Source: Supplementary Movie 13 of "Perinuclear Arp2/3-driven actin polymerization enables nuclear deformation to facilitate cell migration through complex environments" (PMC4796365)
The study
The authors film mouse bone-marrow-derived dendritic cells migrating in microfabricated channels (about 7 µm wide) with narrow constrictions, and ask how cells get their nucleus and other bulky contents through.

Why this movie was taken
It belongs to experiments in which cells first take up polystyrene beads, so that objects other than the nucleus are carried through the channels. Here cells were given beads of two diameters, 3 µm and 2 µm; constrictions are 3 µm wide and 20 µm long. Cells express LifeAct-GFP, which labels actin filaments. Five parallel channels are stacked, each with a constriction near its middle. Left panel: phase contrast (3 µm beads are bright spots). Middle: merge of LifeAct-GFP (green), Hoechst-stained DNA (red) and 2 µm beads (cyan). Right: grey single channel, unlabelled but apparently LifeAct-GFP. White arrows, when present, mark 2 µm beads. Low-resolution (20x) imaging; clock in hours:minutes, 00:00 to 04:58, about 2 min per frame (inferred). Scale bar 20 µm.

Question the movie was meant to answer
How is the LifeAct-GFP signal distributed in cells carrying beads of two sizes as they meet the constriction, and does it depend on bead size?

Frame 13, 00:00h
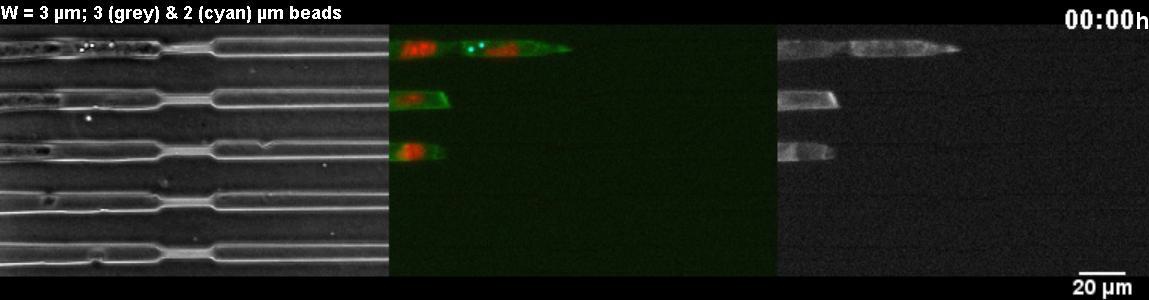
Dendritic cells patrol tissue by squeezing through gaps, and these confined cells fill their 7 µm channels as plugs. In such confinement, actin polymerisation at the front and actomyosin contraction along the cortex and rear typically drive movement. The nucleus is usually the largest and stiffest cargo, so a 3 µm constriction forces it to deform. Polystyrene beads, held in the cell after uptake, are rigid but carry no lamina or chromatin. Comparing 3 µm beads, which match the gap width, with 2 µm beads, which should fit, asks whether actin responds to a bulky object as such or to something specific to the nucleus.

At the start, the leading cell in the top channel is already probing the constriction: its front narrows to a point inside it, while its Hoechst-stained nucleus remains in the wide channel. Two 2 µm beads lie behind that nucleus, and bright phase spots nearby probably include 3 µm beads. A second cell follows closely. Its LifeAct signal is weak, and the leader shows only modest cortical and rear enrichment, with no strong focus at the constriction. In the second channel, a cell concentrates actin in an oblique band at its front, probably its advancing edge; the third channel's cell is dimmer. The nuclei and beads have yet to be challenged.

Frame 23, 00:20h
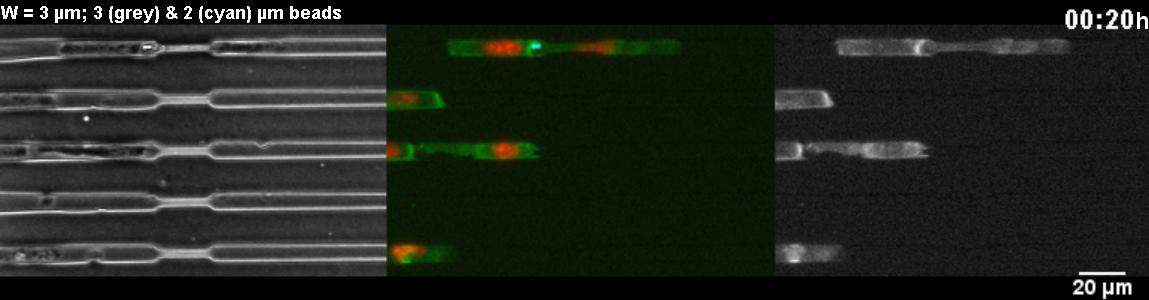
The leading dendritic cell gets its nucleus through before its beads. After its front spreads beyond the constriction, the nucleus follows, thinning into a long strand by 00:14 to 00:16, and by 00:20 it is emerging on the far side. Chromatin and lamina thus yielded within about 10 minutes, with no LifeAct focus around the nucleus at this resolution. Four round objects travel behind it in phase: two give the 2 µm bead signal and two do not, so the latter are probably its 3 µm beads. By 00:20 an unlabelled one has reached the mouth, just ahead of the 2 µm beads, and none wears a LifeAct coat. A bright LifeAct band lies just behind the beads, where the follower now abuts; it could be the leader's contracting rear or the follower's front.

In the third channel, a cell pushes its front through the constriction by 00:16, then retracts, drawing its nucleus back from the mouth: a failed attempt, perhaps because the tail behind, still touching another cell, held it.

The second channel's cell has not advanced, so its actin-rich edge may be a stalled front or a rear.

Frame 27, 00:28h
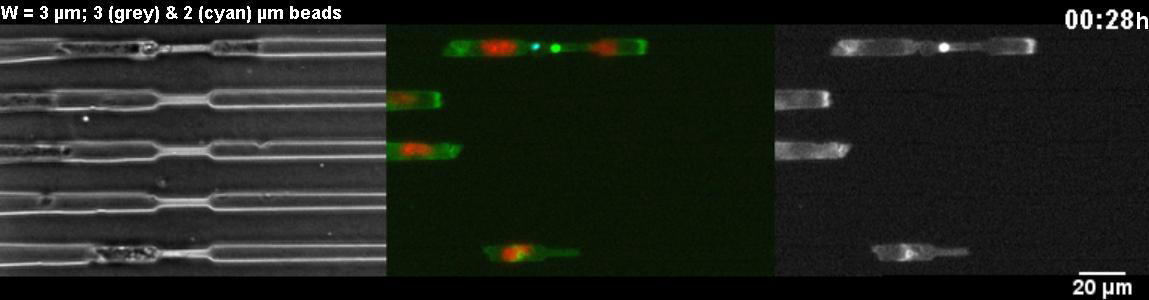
Actin assembles tightly around a bead that has entered the gap. In the top channel, a compact LifeAct focus forms just inside the constriction between 00:22 and 00:24 and persists. It coincides with a round phase object that fills the gap and lacks the 2 µm bead signal, so it is most likely a coat on a 3 µm bead; in another bead movie of this study, similar foci sit on single, clearly resolved beads in equally narrow gaps. The 2 µm beads, still at the entrance, have no such coat. Meanwhile the leader stalls: its nucleus barely moves, while its far edge retracts roughly 15 µm and becomes actin-rich. The wedged bead probably anchors the tail, with the front contracting or losing protrusive activity.

In the bottom channel, a cell arrives at about 6 µm/min and by 00:28 sends a narrow process into the constriction, its nucleus still outside. Its bright actin patch beside or behind the nucleus was present in the wide channel, so confinement by the gap did not trigger it.

The third channel's cell withdraws about 40 µm, slowing as it goes, and its pointed front becomes blunt. Its neighbour's nucleus leaves view too, fitting tail traction or reversed polarity. The second channel's cell remains stalled.

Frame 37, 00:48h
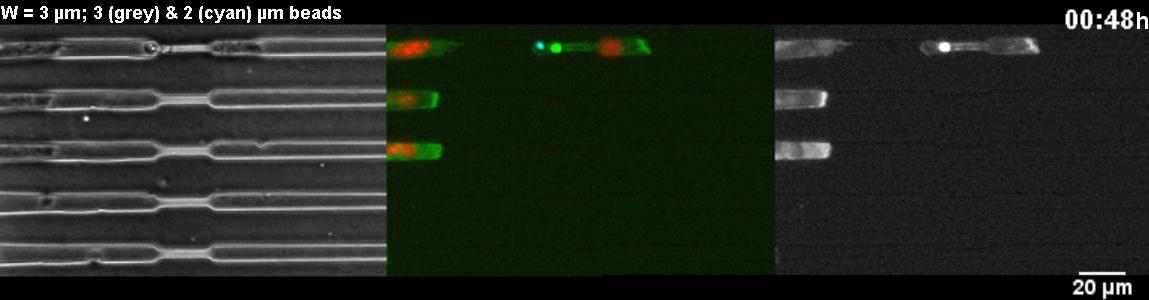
The leading cell in the top channel is anchored by its own rear. The follower backs off by 00:32, touches again around 00:38, then withdraws toward the channel's start, yet the compact LifeAct focus stays put. The focus therefore belongs to the leader, not to a contact or the follower's front. It still overlies the round object just inside the gap, as expected for an actin-coated 3 µm bead wedged there. A dim rounded rear at the entrance encloses the 2 µm beads, and probably the second 3 µm bead, none with a comparable coat. A thin LifeAct-positive strand joins it, through the focus, to the nucleus and body beyond. Both ends barely move for 20 minutes, so the snag is persistent. Whether the coat helps hold the bead or works to push it through cannot be told.

The bottom cell aborts: its process briefly brightens at the tip, retracts by 00:34 with the nucleus never having entered, and the cell runs back at roughly 8 µm/min, leaving view by 00:44. With no visible neighbour pulling it, reversed polarity is likely. The third channel's cell re-extends briefly, then retreats; the second's remains stalled.

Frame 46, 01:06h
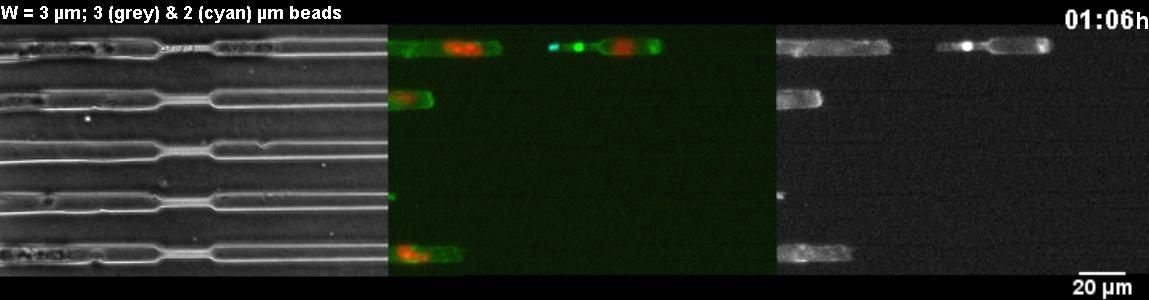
The leader draws its bead-filled rear into the constriction. The coated bead and 2 µm beads hold position until 00:54; at 00:56 the bead slips back into the mouth and its LifeAct coat spreads into the brightening rear cortex. By 01:00 the rear bulb has narrowed into the gap and the focus has re-formed on the bead, which reaches about 12 µm in by 01:04. A second round object, also without the 2 µm signal and probably the other 3 µm bead, follows. At 01:02 LifeAct brightens on it while the front focus dims; two minutes later the front one is bright again and the rear one faint. Actin is thus assembling and disassembling on separate cargo within minutes, not marking a pinch. The 2 µm beads, last in line at the entrance, stay uncoated. Rear contraction could have driven this repositioning.

The front and nucleus surge forward by 01:00, then pull back slightly, so the tether still restrains the leader.

Behind it, a cell, probably the returning follower, advances at about 7 µm/min. The third channel's cell retreats out of view, actin-rich at its trailing end, consistent with reversed polarity. The bottom channel sees another reversal, then re-entry; the second channel's cell remains stalled.

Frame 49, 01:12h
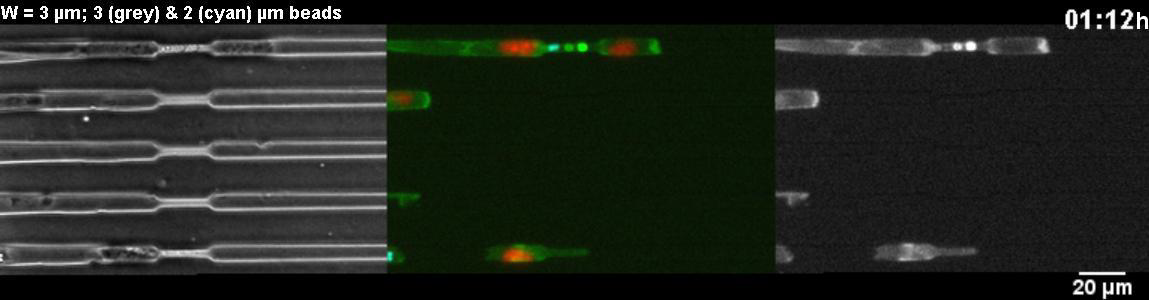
The leading cell in the top channel now carries two compact LifeAct foci inside the constriction. The second appears between 01:10 and 01:12, about 6 µm behind the first, while the nucleus, front and 2 µm beads barely move. Each focus lies on a round phase object without the 2 µm signal, so these are probably actin coats on two separate 3 µm beads. The rear bead had already been in the gap for several minutes with little LifeAct, so squeezing does not guarantee a coat at once. The 2 µm beads, in the same strand, lack a comparable focus, so sitting in the gap is not enough. The follower slows at the entrance and touches the leader's rear, its nucleus still outside.

In the bottom channel, the cell arrives faster than before, its nucleus covering about 23 µm in two minutes and then slowing. By 01:12 a thin, dim process nearly spans the gap. At 01:10 a LifeAct ring roughly 3 µm across appears beside its nucleus, in the wide channel, then loses definition. A transient coat on a bead or vacuole would fit, and would not require squeezing. A bead-carrying cell appears behind it. The fourth channel's cell extends along one wall; the second's remains stalled.

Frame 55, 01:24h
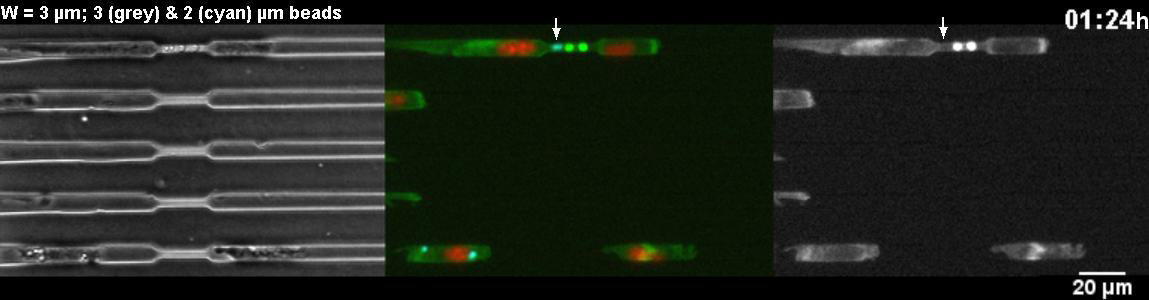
The bottom channel's cell passes its nucleus through the gap quickly. Its front spreads beyond the constriction by 01:14, while LifeAct brightens at the mouth, just ahead of the nucleus. The nucleus enters by 01:16, fills the gap as a thin strand at 01:18 to 01:20, and emerges at 01:22; by 01:24 the rear is free too. That transient patch could be actin helping the nucleus in; in other dendritic-cell work, confinement triggers a central actin pool between front and nucleus (PMC12307229). Actin on a granule is the alternative. LifeAct persists beside the nucleus after exit, so squeezing is not required for it.

The top leader remains stalled, its two compact LifeAct foci bright and nearly fixed for 12 minutes, each over a round object without the 2 µm signal. The arrowed 2 µm bead signal, which phase resolves as two beads, sits just behind them in the same strand without a comparable shell. At equal confinement in one tail, actin therefore favours the larger beads, which span the gap, over the smaller ones, which do not. The follower's nucleus waits at the entrance.

The next bottom cell slows about 20 µm short of the gap; its 2 µm beads also lack actin shells.

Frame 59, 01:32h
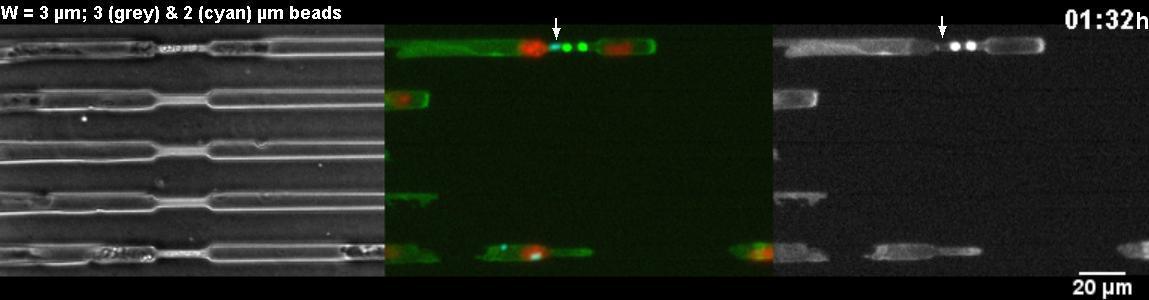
The next bottom-channel cell resumes migration and tests the gap. It hesitates until about 01:28, moves up to the mouth, and by 01:32 has pushed a thin process almost through the constriction. Its nucleus now sits at the entrance, overlapping the 2 µm bead signal it had carried ahead, which phase resolves as a small group of beads. No LifeAct shell surrounds them. At 01:28 a compact LifeAct spot flashes at the bead cluster behind the nucleus in the wide channel, where round objects without the 2 µm signal lie. It lasts one frame only; if it is a coat on a 3 µm bead, squeezing was not needed to start it.

The cell that already passed runs away at about 6 µm/min, its LifeAct patch still flickering beside the nucleus well clear of the gap. This again suggests an actin pool that squeezing does not sustain.

In the top channel, both beads keep their LifeAct coats, the rear one for about 20 minutes, with the 2 µm beads still uncoated behind them. The follower's nucleus moves up and shortens against the mouth as LifeAct brightens behind it at 01:30. Its own rear or another cell could be pressing it forward, and the leader's bead-filled strand may be blocking the gap.

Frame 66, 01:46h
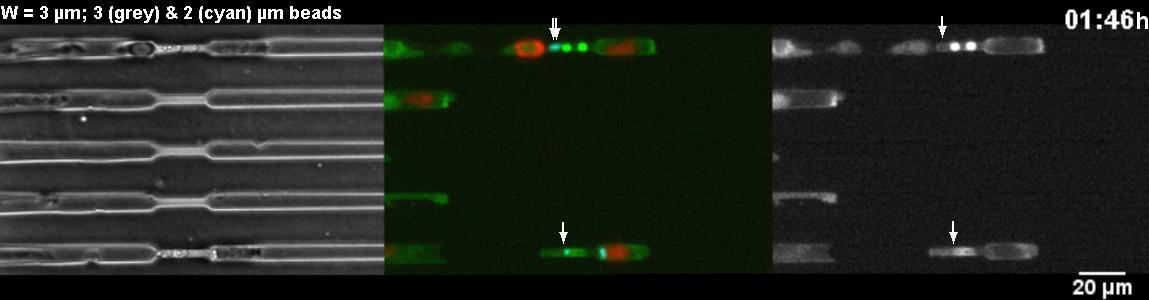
The bottom channel's cell gets its nucleus through while the bead-carrying rear lags. The nucleus stretches along the gap at 01:34 to 01:36, as LifeAct outlines the rear bulb, consistent with rear contraction, and is out by 01:40. A group of 2 µm beads emerges just behind it, without shells. Another 2 µm bead stays in the gap with several round objects that lack its signal, and the cell stalls there. LifeAct flares on the objects at the tail end as they are drawn into the mouth at 01:40, then becomes patchy; it does not settle into foci like the top leader's two, still fixed beside their uncoated 2 µm beads.

Behind that leader, the bright LifeAct body retreats about 50 µm, mostly after 01:36. The waiting nucleus stays at the mouth, rounds up with a LifeAct rim, and trails dim, beaded strands. The retreating body could be a separate cell or the follower's own rear pulling away from a trapped nucleus.

The second channel's cell finally advances about 10 µm, nucleus following, so its actin-rich edge is behaving as a front.

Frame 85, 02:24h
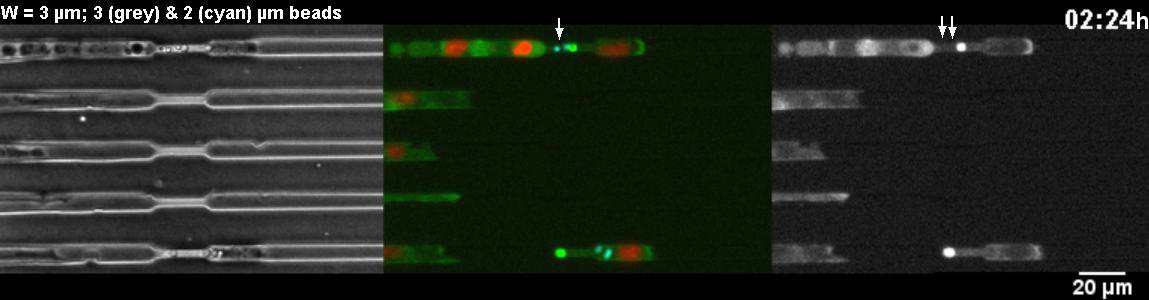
The bottom-channel cell now sorts its cargo by size. Its lagging 2 µm bead moves forward about 10 µm by 01:52 and then creeps out uncoated to join the others, while LifeAct condenses by 01:58 on the rearmost round object, probably a 3 µm bead. That coated bead stays in the gap, joined to the stalled cell by a thin strand. A second object without the 2 µm signal just ahead carries only weak LifeAct, loses it by about 02:08 and slips out by about 02:14. So not every such bead keeps a coat or wedges.

The top leader keeps both foci until 02:22, though the rear one dims from 02:20. By 02:24 the front one has gone as its bead reaches the exit, and the rear one is bright again. The coat may thus have been lost because the squeeze ended. The 2 µm beads stay uncoated, and the cell's front retracts slightly.

Behind it, the bright body returns with its own nucleus, indicating a separate cell, and presses against the waiting one. Both then stall, segmented and rounded, perhaps blocked or dying.

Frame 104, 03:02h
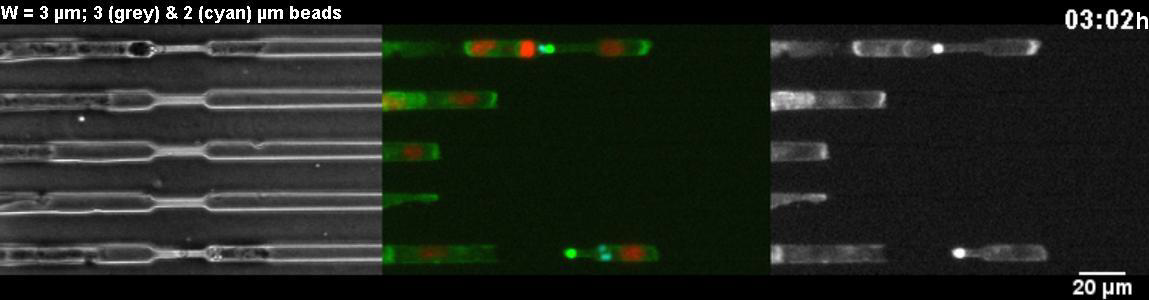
Actin coats the leader's remaining 3 µm bead only while the gap confines it. In the top channel, the coated bead and the 2 µm beads slide back about 12 µm to the entrance by 02:50, while the nucleus stays put and the tether lengthens. As the bead drops into the wider mouth at 02:52 its coat spreads, and by 02:54 it has nearly gone; as the bead re-enters, faint LifeAct returns at 02:56 and a full focus by 02:58. The bottom focus stays bright throughout, so defocus is unlikely. The 3 µm bead that has already left is visible beyond the exit from 02:38, behind the nucleus, without a coat. Assembly and loss each take only a few minutes.

The bottom coated bead creeps about 5 µm forward; the 2 µm beads remain uncoated by the nucleus.

Behind the leader, the second cell sheds its segmented look and advances about 11 µm with an actin-rich rear, so it was not dying. The compact nucleus at the mouth, in a dark phase body, still might be.

The second channel's nucleus shifts toward its front as a bright cell arrives behind.

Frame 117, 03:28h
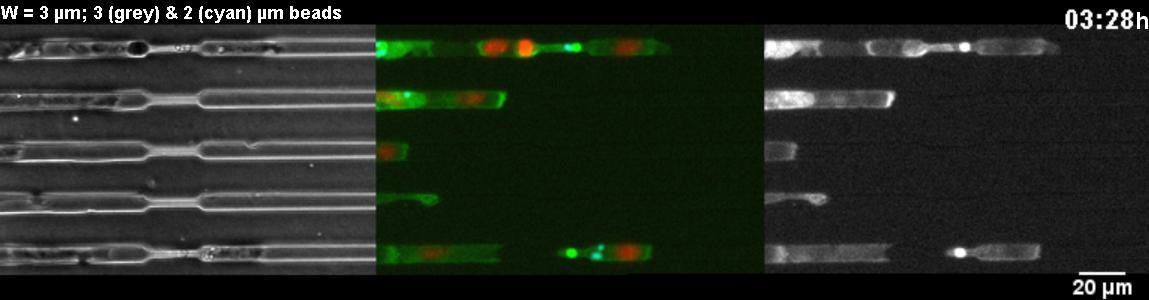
The top leader is freeing its trapped bead. The coated bead, which had been just inside the entrance, creeps about 8 µm by 03:24, then moves several micrometres more in four minutes toward the exit. Three round objects travel in line: the 3 µm bead in front, under the LifeAct focus, and the two 2 µm beads directly behind it, uncoated. The nucleus, the front and the already freed 3 µm bead move on too, the latter still without a coat. Front traction, rear contraction or both have probably overcome the snag, and the bead's persistent actin coat may help, but its role cannot be read from position alone.

Behind it, the second cell moves up about 8 µm and LifeAct brightens around the compact nucleus, tapering into the gap. This is either a revived cell or the second cell's front wrapping a corpse.

The bottom coated bead creeps about 3 µm while its cell's nucleus stalls. Dim LifeAct now trails behind it, so the focus is not simply the tail's tip.

The second channel's cell loses its front actin band by 03:06, re-extends, and rebuilds it by 03:20, confirming a dynamic front.

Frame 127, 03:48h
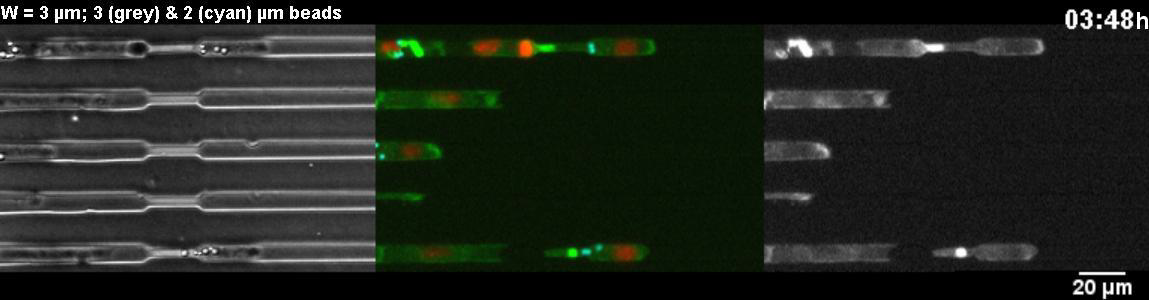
The top leader's second 3 µm bead leaves the gap and loses its actin coat. The focus is still compact at 03:32; by 03:34 this bead and both 2 µm beads are passing the exit, and by 03:36 to 03:40 four beads, two of each kind, lie bare behind the nucleus. A separate, weaker LifeAct patch remains in the gap about 8 µm behind the 2 µm beads and fades by 03:38. An elongated one then forms at 03:40 and slides toward the entrance, in a stretch where phase shows no bead. This is probably contracting tail or the front of the cell at the mouth, so compact LifeAct is not always a bead coat.

Far behind it, intense LifeAct clumps appear in the wide channel from 03:34 as a bead-carrying cell arrives. They merge into an arc beside its beads, and by 03:48 a hollow ring seems to enclose one large bead. Actin can thus gather at unsqueezed cargo.

The bottom coated bead holds while 2 µm bead signal slips back about 5 µm toward it. The third channel's cell advances about 15 µm and builds a front actin crescent; the second's nucleus retreats about 10 µm as its bright neighbour leaves.

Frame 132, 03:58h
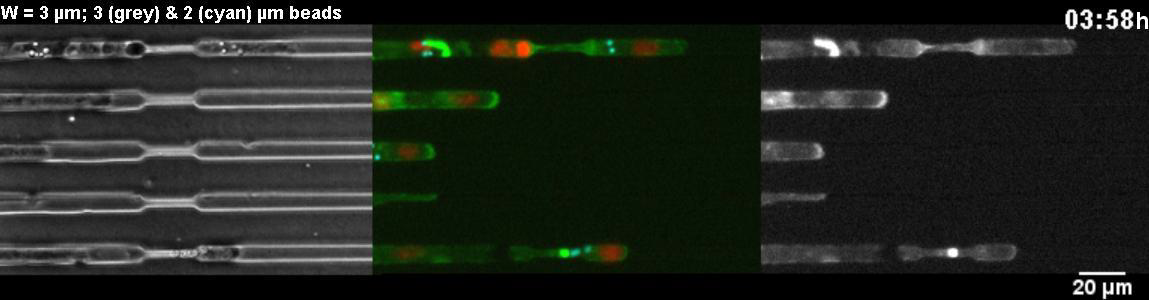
The top leader, its four beads now clear of the gap, advances. LifeAct in the gap spreads into a thin strand by 03:52 and dims further, while the nucleus and all beads move forward about 8 µm and the front about 14 µm. None of the beads is coated in the wide channel. A strand still reaches the compact nucleus at the mouth; it may be leader tail or that cell's front.

The bottom leader does the opposite: its front and nucleus draw back and LifeAct spreads rearward, flaring at the entrance by 03:56. The coated bead shifts back slightly with the uncoated 2 µm beads, so contents are flowing rearward, probably through weakening polarity.

Far back in the top channel, the intense LifeAct arc advances about 14 µm along the front of a bead cluster while the neighbouring ring disappears, so actin can concentrate strongly without squeezing.

The second channel's nucleus jumps forward by 03:52 as its bright neighbour returns, suggesting contact pushes or repolarises it; its front band re-forms by 03:56.

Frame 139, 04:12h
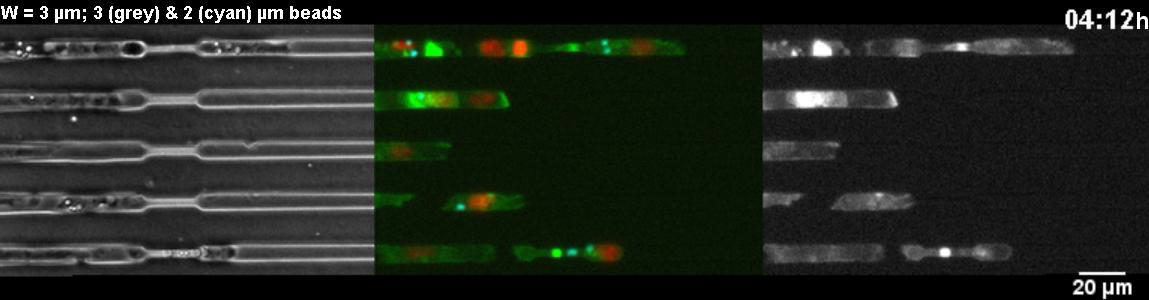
The top leader pauses. Its nucleus, front and 2 µm beads hold almost still while LifeAct gathers in the tail at the constriction's exit from 04:00 and condenses into a compact focus. The gap holds no bead there, and all four beads lie well ahead, uncoated, so this is better explained by local tail contraction than by a bead shell. Far behind, the intense arc rounds into a clump in the wide channel, just ahead of a cluster of beads rather than around them.

In the fourth channel, a cell that had sent only a thin process along one wall brings its nucleus in at about 5 µm/min. Its rear brightens, then parts from a trailing cell by 04:12. Its 2 µm bead signal follows, with other round beads beside it, all without coats in the wide channel.

The third channel's cell swaps its front crescent for a thin wall-hugging process. In the second, the neighbour closes in, its LifeAct intensifying behind its nucleus, probably rear contraction, and the cell ahead advances a few micrometres. The bottom cell stays stalled.

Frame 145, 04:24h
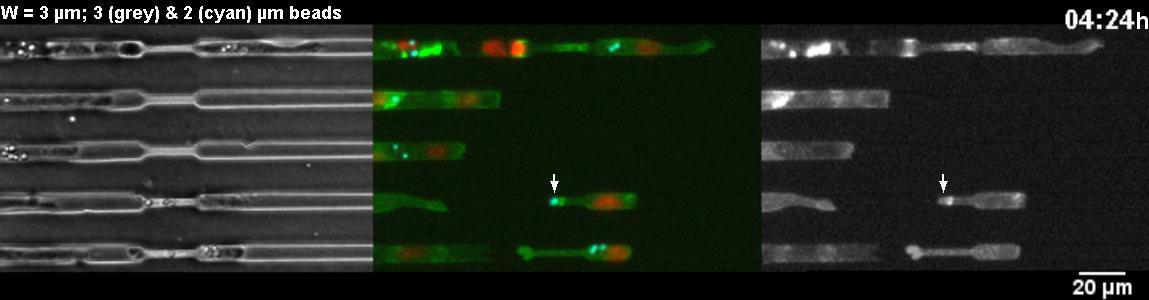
The bottom cell gives up its wedged bead. Its long-lived focus stays bright through 04:20, then collapses by 04:22, and a single round object remains in the gap exactly where the focus had been, while the 2 µm bead signal beside it moves forward to the nucleus by 04:24. The cell has probably let go of a 3 µm bead, with its actin coat dismantled at the same moment; whether coat loss causes the release or follows it is unclear. The tail still reaches the entrance.

The fourth channel's cell passes the constriction quickly, nucleus first. Its front enters by 04:16, the nucleus tapers in at 04:18, stretches through the gap at 04:20 and is out by 04:22, without a LifeAct focus around it at this resolution. The rear follows: the arrowed 2 µm bead signal moves about 11 µm into the gap in two minutes. LifeAct brightens at 04:24 just ahead of it, not on it, beside other bead-like contrast. One large bead is left at the mouth, outside the LifeAct signal.

The top leader's exit focus spreads and weakens, without onward passage. In the second channel, the neighbour's bright body retreats as the leading cell's front band fades and its nucleus draws back, again suggesting coupling.

